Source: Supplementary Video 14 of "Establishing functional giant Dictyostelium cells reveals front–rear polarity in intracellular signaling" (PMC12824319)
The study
The authors enlarge living Dictyostelium discoideum cells by partly inhibiting cytokinesis, using blebbistatin (10 µM, a myosin II inhibitor) together with shaking culture. The cells become multinucleated. They are then placed on glass and imaged live with fluorescent probes for signalling molecules and the cytoskeleton.

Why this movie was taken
It is one of two movies in which F-actin is filmed in giant cells by super-resolution spinning-disk confocal microscopy (CSU-W1 SoRa, 100× objective). Single greyscale panel; brighter should mean more F-actin probe. The probe is a Lifeact fusion to a red fluorescent protein (the methods list mCherry-Lifeact and Lifeact14-mScarletI; which one was used here is not certain). The background is wild-type AX2 as far as the text indicates. The focal plane and any starvation time for this movie are not stated in the available text. The printed clock runs from 0 to 240 s over 25 frames, about 10 s apart if evenly spaced. A scale bar is drawn, but its length is not printed.

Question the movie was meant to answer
How is F-actin arranged in a giant cell at this resolution, and how does it change over time?

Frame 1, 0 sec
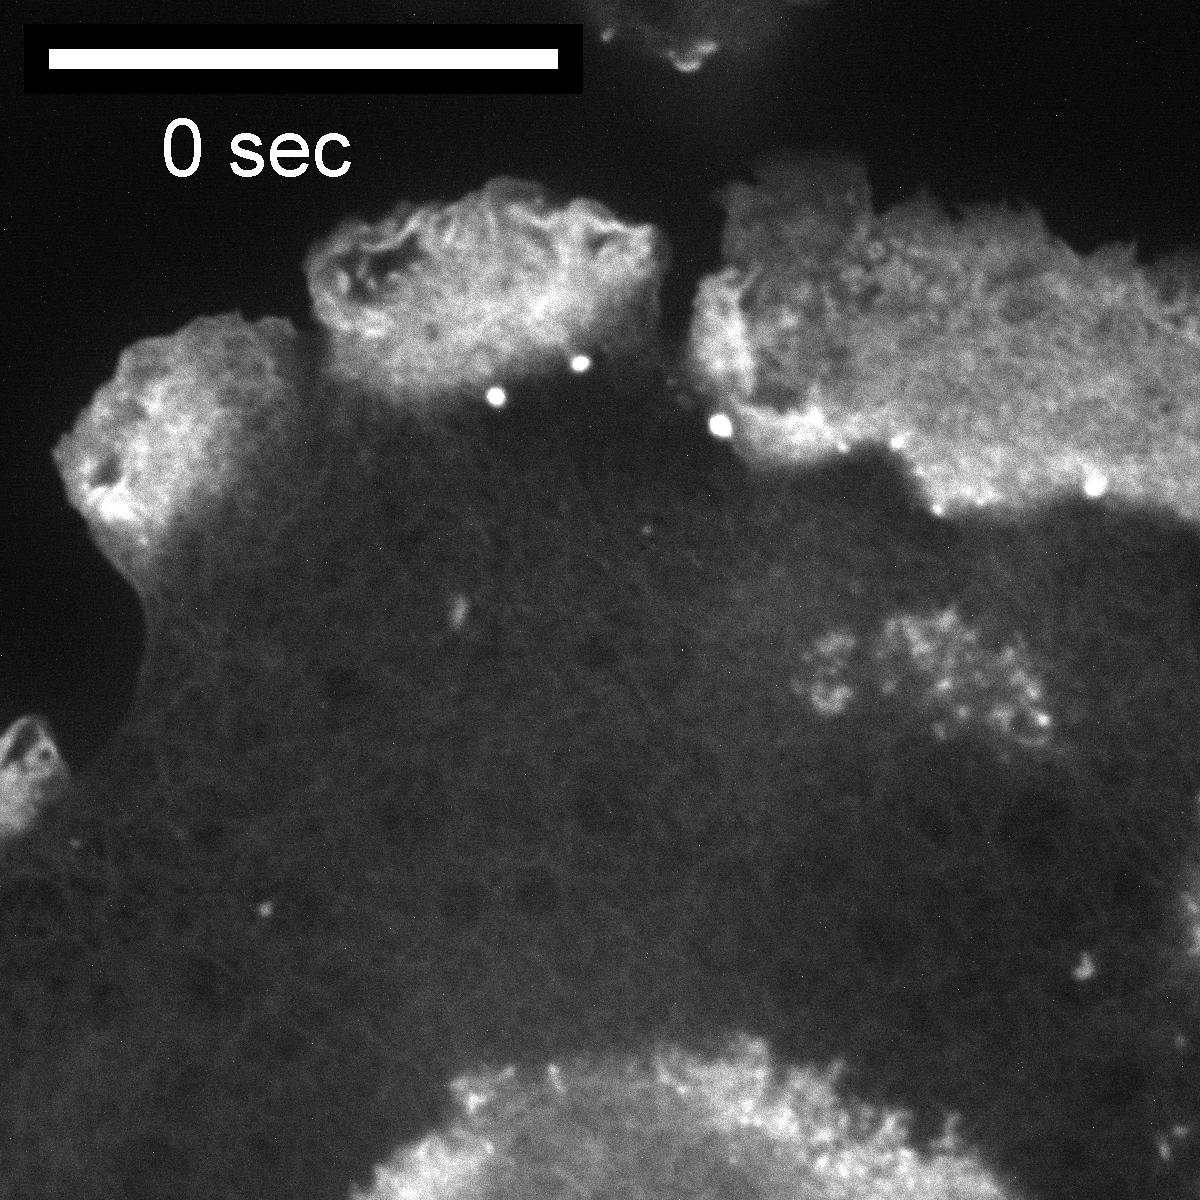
This giant, multinucleate Dictyostelium cell has so much cortex that several actin programmes can run side by side, and Lifeact reports where filaments are dense. In normal-sized cells, Ras and PIP3 signalling drives Arp2/3-branched actin at protrusions and cups, while quieter cortex carries a sparser, myosin-II-linked mesh. The same excitable network can also make actin waves that travel along the substrate-facing membrane. The movie asks how these states share one oversized cell and how they change over minutes.

At the start, the cell is already split into distinct zones. Along its free edge, separate F-actin-rich lobes look like active fronts: the broadest ends in a thin, jagged lamella, and others carry folded ridges around dark hollows, probably ruffles or macropinocytic cups. Between lobes, the margin is smooth, concave and actin-poor, as expected of membrane held under tension. The interior keeps only a faint filamentous mesh, consistent with a focal plane near the basal cortex. Deep within it, a large domain has a dense, ragged rim around a dimmer centre, resembling a basal wave, and a nearby cluster of puncta could be a wave starting or dying. The compact bright spots beside the lobes may be endocytic or adhesion-related actin; one frame cannot show direction or turnover.

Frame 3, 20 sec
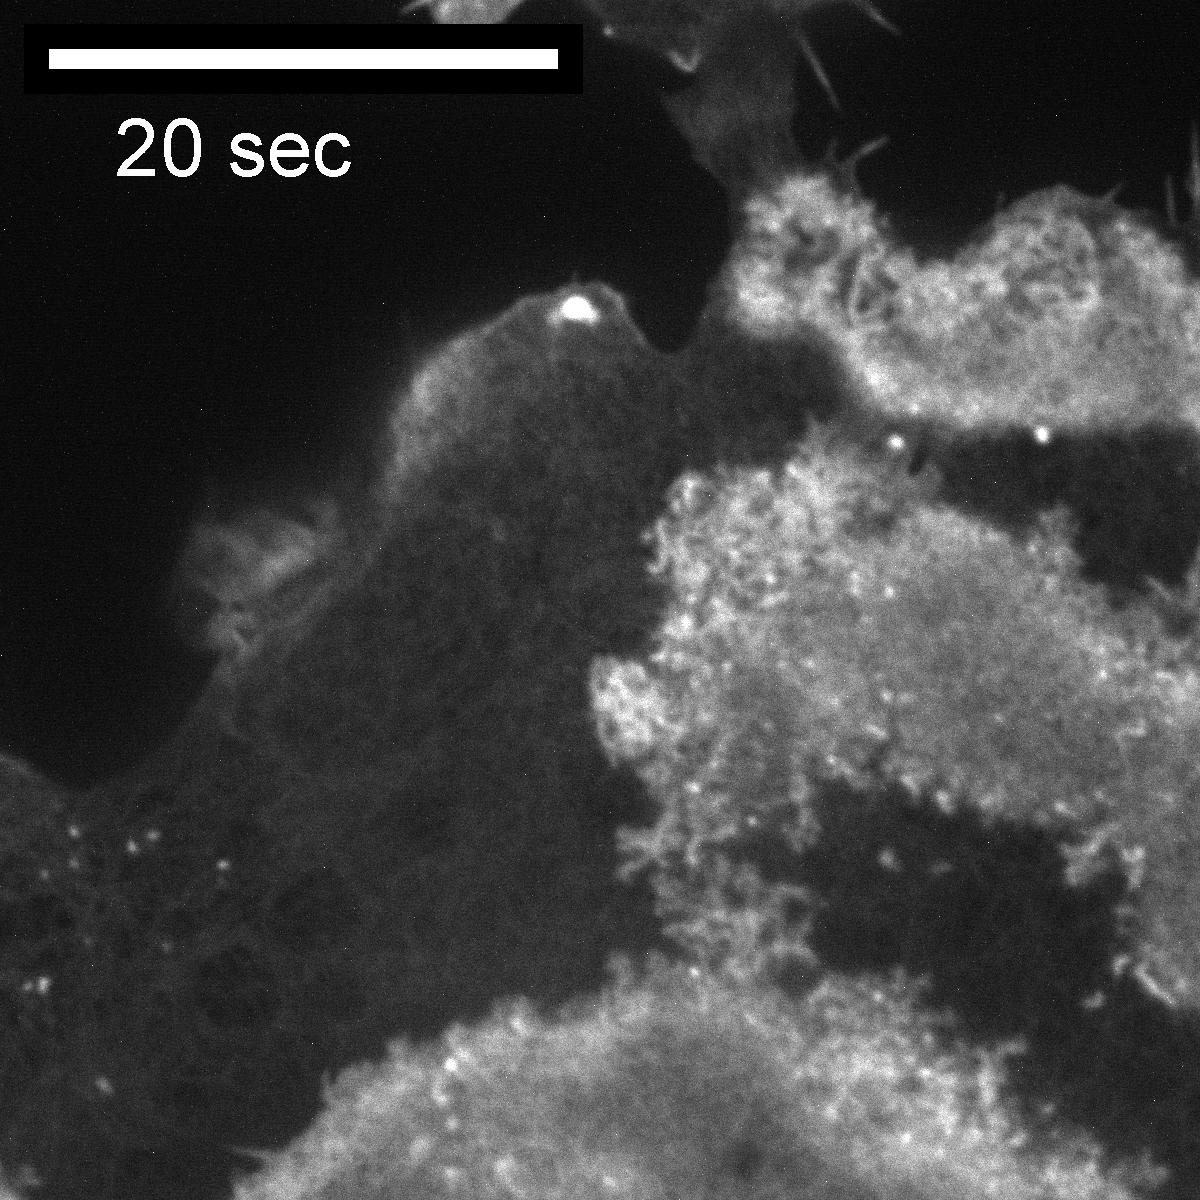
The deep cluster of puncta was a basal actin wave being born. Within 10 s it becomes a continuous patch, and by 20 s a broad domain with a lacy, ragged rim around a smoother, dimmer centre, while the older domain below also widens. Small islands appear just ahead of the patch and are then absorbed, so the front probably advances by igniting new Arp2/3 nucleation in excitable membrane, rather than by filaments sliding outward; wave fronts elsewhere also jump forward by adding new actin clusters (PMC3199247). The two domains now touch through a lacy bridge, and another enters from the side and joins. In other giant Dictyostelium cells colliding waves annihilate (PMC6413885), though waves can also fuse (PMC2851664); here no gap has opened yet.

The two left-hand marginal lobes do the opposite: their actin condenses at 10 s, then is largely lost as the edge draws back, leaving thin cortex and one intense knot. The broad front persists and still protrudes: the dim lamella at its corner lengthens into a tongue that by 20 s passes a neighbouring F-actin-labelled edge, while the rest of its margin carries thin spikes, perhaps filopodia or retraction fibres. Competition for shared actin or signalling components could link growth and collapse, but this is a guess.

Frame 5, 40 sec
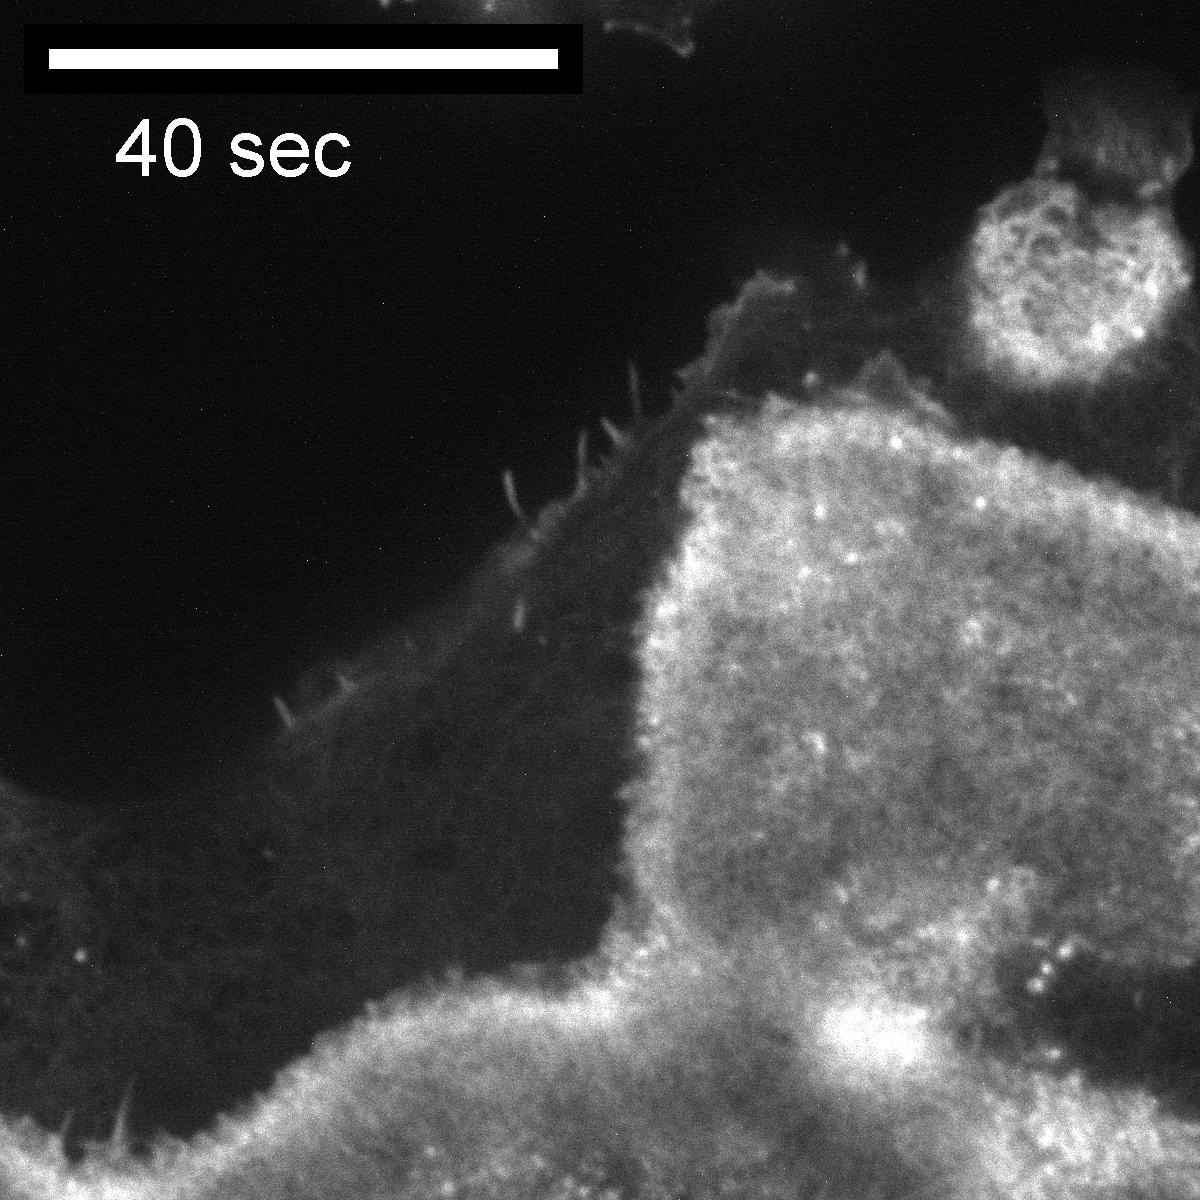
The two basal actin territories have now fused. Their lacy bridge fills in through shrinking actin-poor holes at 30 s, and by 40 s one continuous sheet leaves only a remnant gap. Where the fronts met, the bright rim largely disappears while the dimmer interior persists, so the collision probably ends the advancing edges without switching off the active membrane behind them. A hazy bright focus appears near the junction at 40 s, perhaps actin piled up above the focal plane.

The outer rim changes from ragged and lacy to a dense, nearly continuous band, suggesting nucleation is now coordinated along the front. The left-facing front hardly advances, whereas the lower domain spreads outward. Long, bright bundles flare in the quiet cortex ahead of it at 30 s and are gone 10 s later.

The broad marginal front breaks down from its left end, leaving specks of F-actin at 30 s and one round, coarsely meshed patch by 40 s. The tongue that grew from that end is lost with it, withdrawn or severed, while the surviving patch sends out a second dim lamella from 30 s, so protrusion follows the remaining dense actin. The left free edge retracts and straightens, keeping spikes that are probably retraction fibres or filopodia; its intense knot stretches into a bundle, then vanishes.

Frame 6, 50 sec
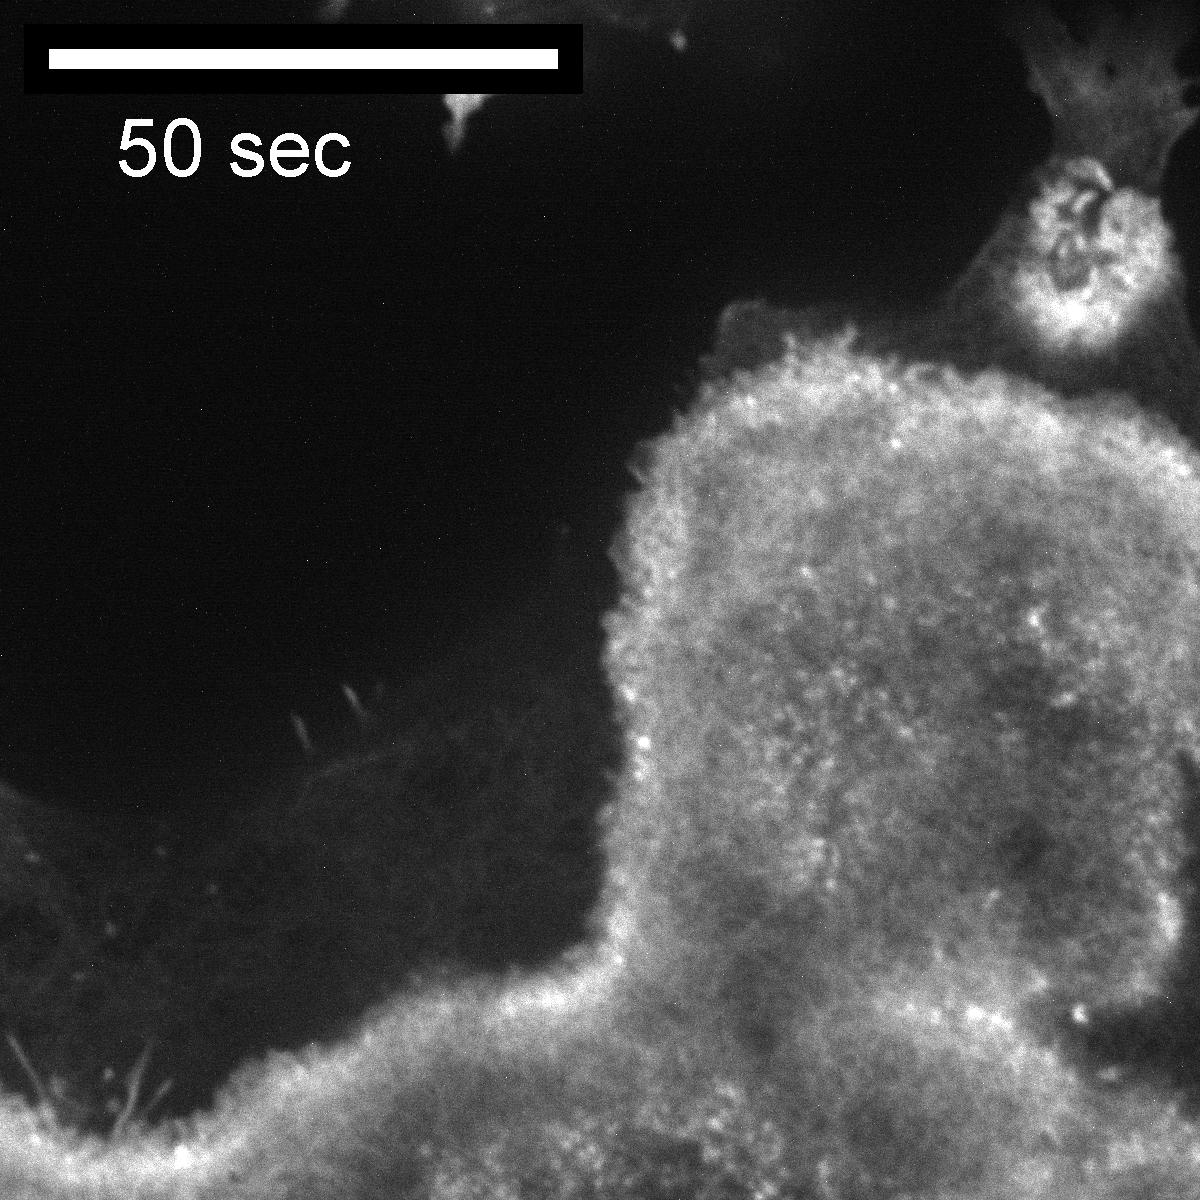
The basal actin wave has now reached the cell margin, because the two move toward each other. The front pushes outward along its upper side and, more slowly, on the left, while the actin-poor free edge keeps retreating and loses most of its spikes. Where they meet, a bright, jagged border with tiny ruffles replaces the thin spiky cortex. In other work, waves arriving at the edge can drive protrusion; a real advance is not yet visible here.

Behind the front, actin thins unevenly into dim patches and puncta, and the domain's far side now has a clear boundary next to an actin-poor area. Disassembly or refractoriness is probably catching up with assembly. The hazy focus at the junction has dispersed, leaving an arc-shaped band, so it was transient.

The round patch at the upper margin shrinks into thick ridges around larger hollows as nearby membrane straightens. The dim lamella beyond it has meanwhile lengthened into a broad tongue that leaves the field, so the patch still feeds a protrusion even as its own branched network is remodelled or begins to die; cup-like folding is also possible.

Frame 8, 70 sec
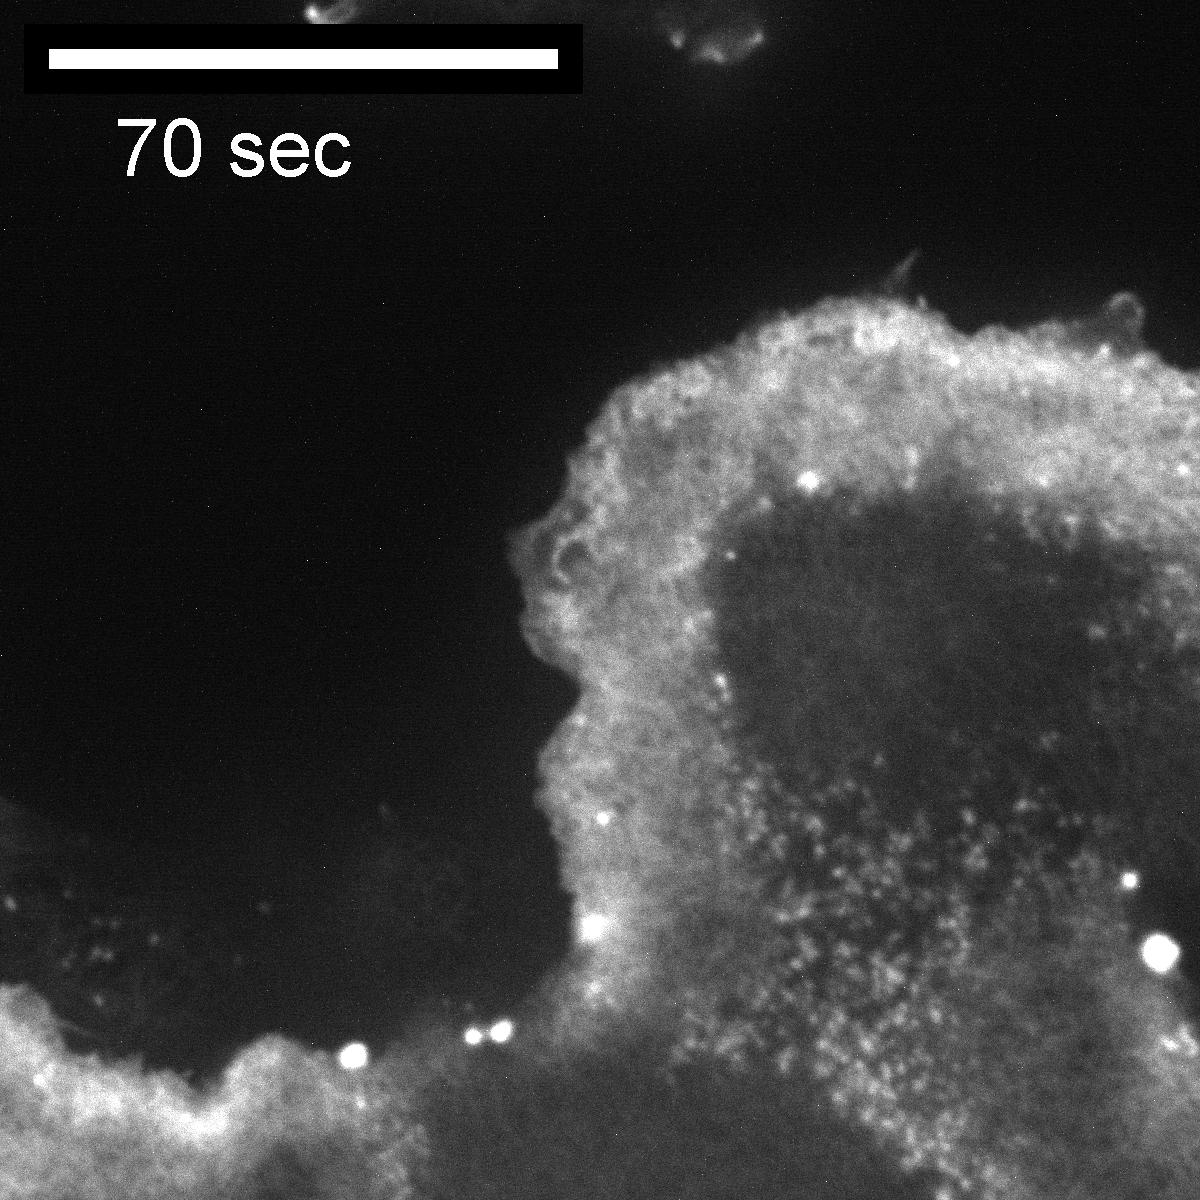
The basal wave has become a travelling band with a true back, because the active membrane behind its front is now switching off. By 60 s the sheet breaks into F-actin puncta around growing dark gaps; by 70 s the upper interior has cleared almost completely, while puncta persist farther down, where clearing is less advanced. The punctate zone lasts, but its individual puncta do not: hardly any at 70 s occupy the sites of those at 60 s, so they are probably brief bursts of nucleation that flicker as the network shuts down. In other giant cells the trailing part of the wave likewise consists of actin puncta lasting about 11 s (PMC6413885). In other work the active territory is rich in PIP3 and the quiet one carries PTEN (PMC3199247); neither is imaged here.

The front now coincides with much of the free edge and drives protrusion: the upper-left margin moves outward as scalloped lobes, with a small ring-like ruffle by 70 s. At the concave corner the band fails instead, leaving compact bright bodies of uncertain identity, perhaps condensed actin remnants.

The round patch collapses to a few ridges and disappears as its membrane retracts, favouring a dying network over a maturing cup. Its tongue splits into strands at 60 s and is gone by 70 s.

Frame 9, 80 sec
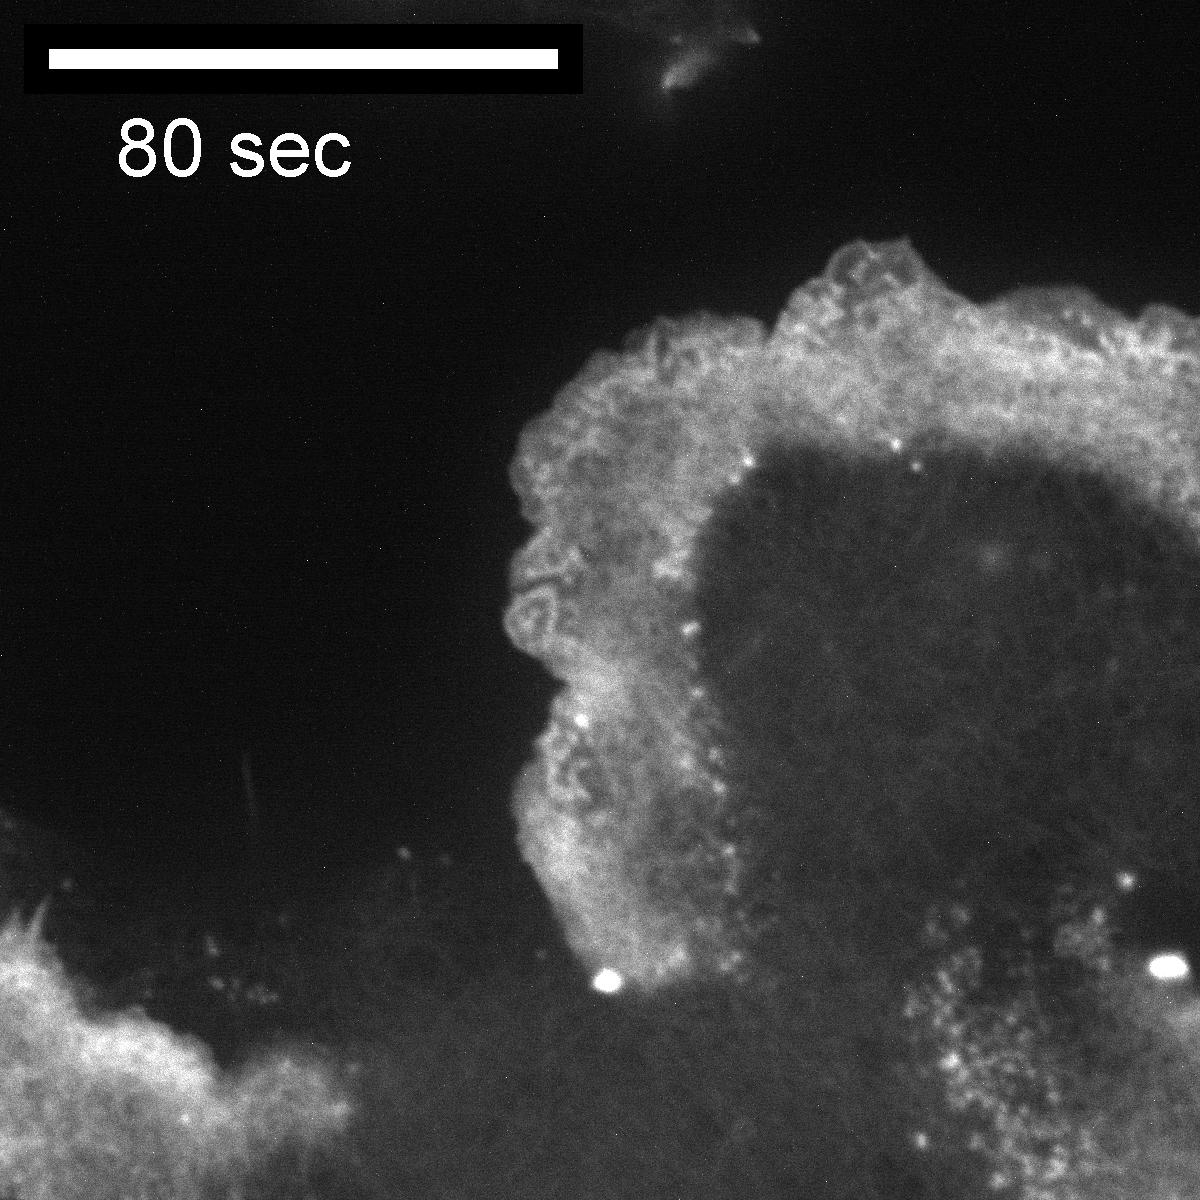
The actin wave is now carrying the margin outward as a unit, with nucleation at its front and disassembly at its back moving in the same direction. The upper edge advances and the back follows, so the band keeps roughly its width instead of filling in behind. This supports the protrusion suggested at 70 s. The edge divides into scalloped lobes, some with a thin, dimmer lamella ahead of the dense network. Looped folds at the left edge and on the upper lobe may be ruffles or young macropinocytic cups.

The punctate zone shrinks within 10 s to some spots along the band's left-hand back and a smaller field deeper in the cell, and almost none of these occupy earlier sites. The puncta therefore probably belong to the wave's retreating back, firing briefly as it passes, rather than seeding a new wave. The cleared cortex keeps only a faint filamentous mesh.

At the concave corner the band now ends abruptly beside a bright body, separated from the advancing lower-left front by actin-poor cortex. The free edge there has been withdrawing into the cell since the band left it, so membrane without dense actin is pulled in while membrane carrying the band goes out.

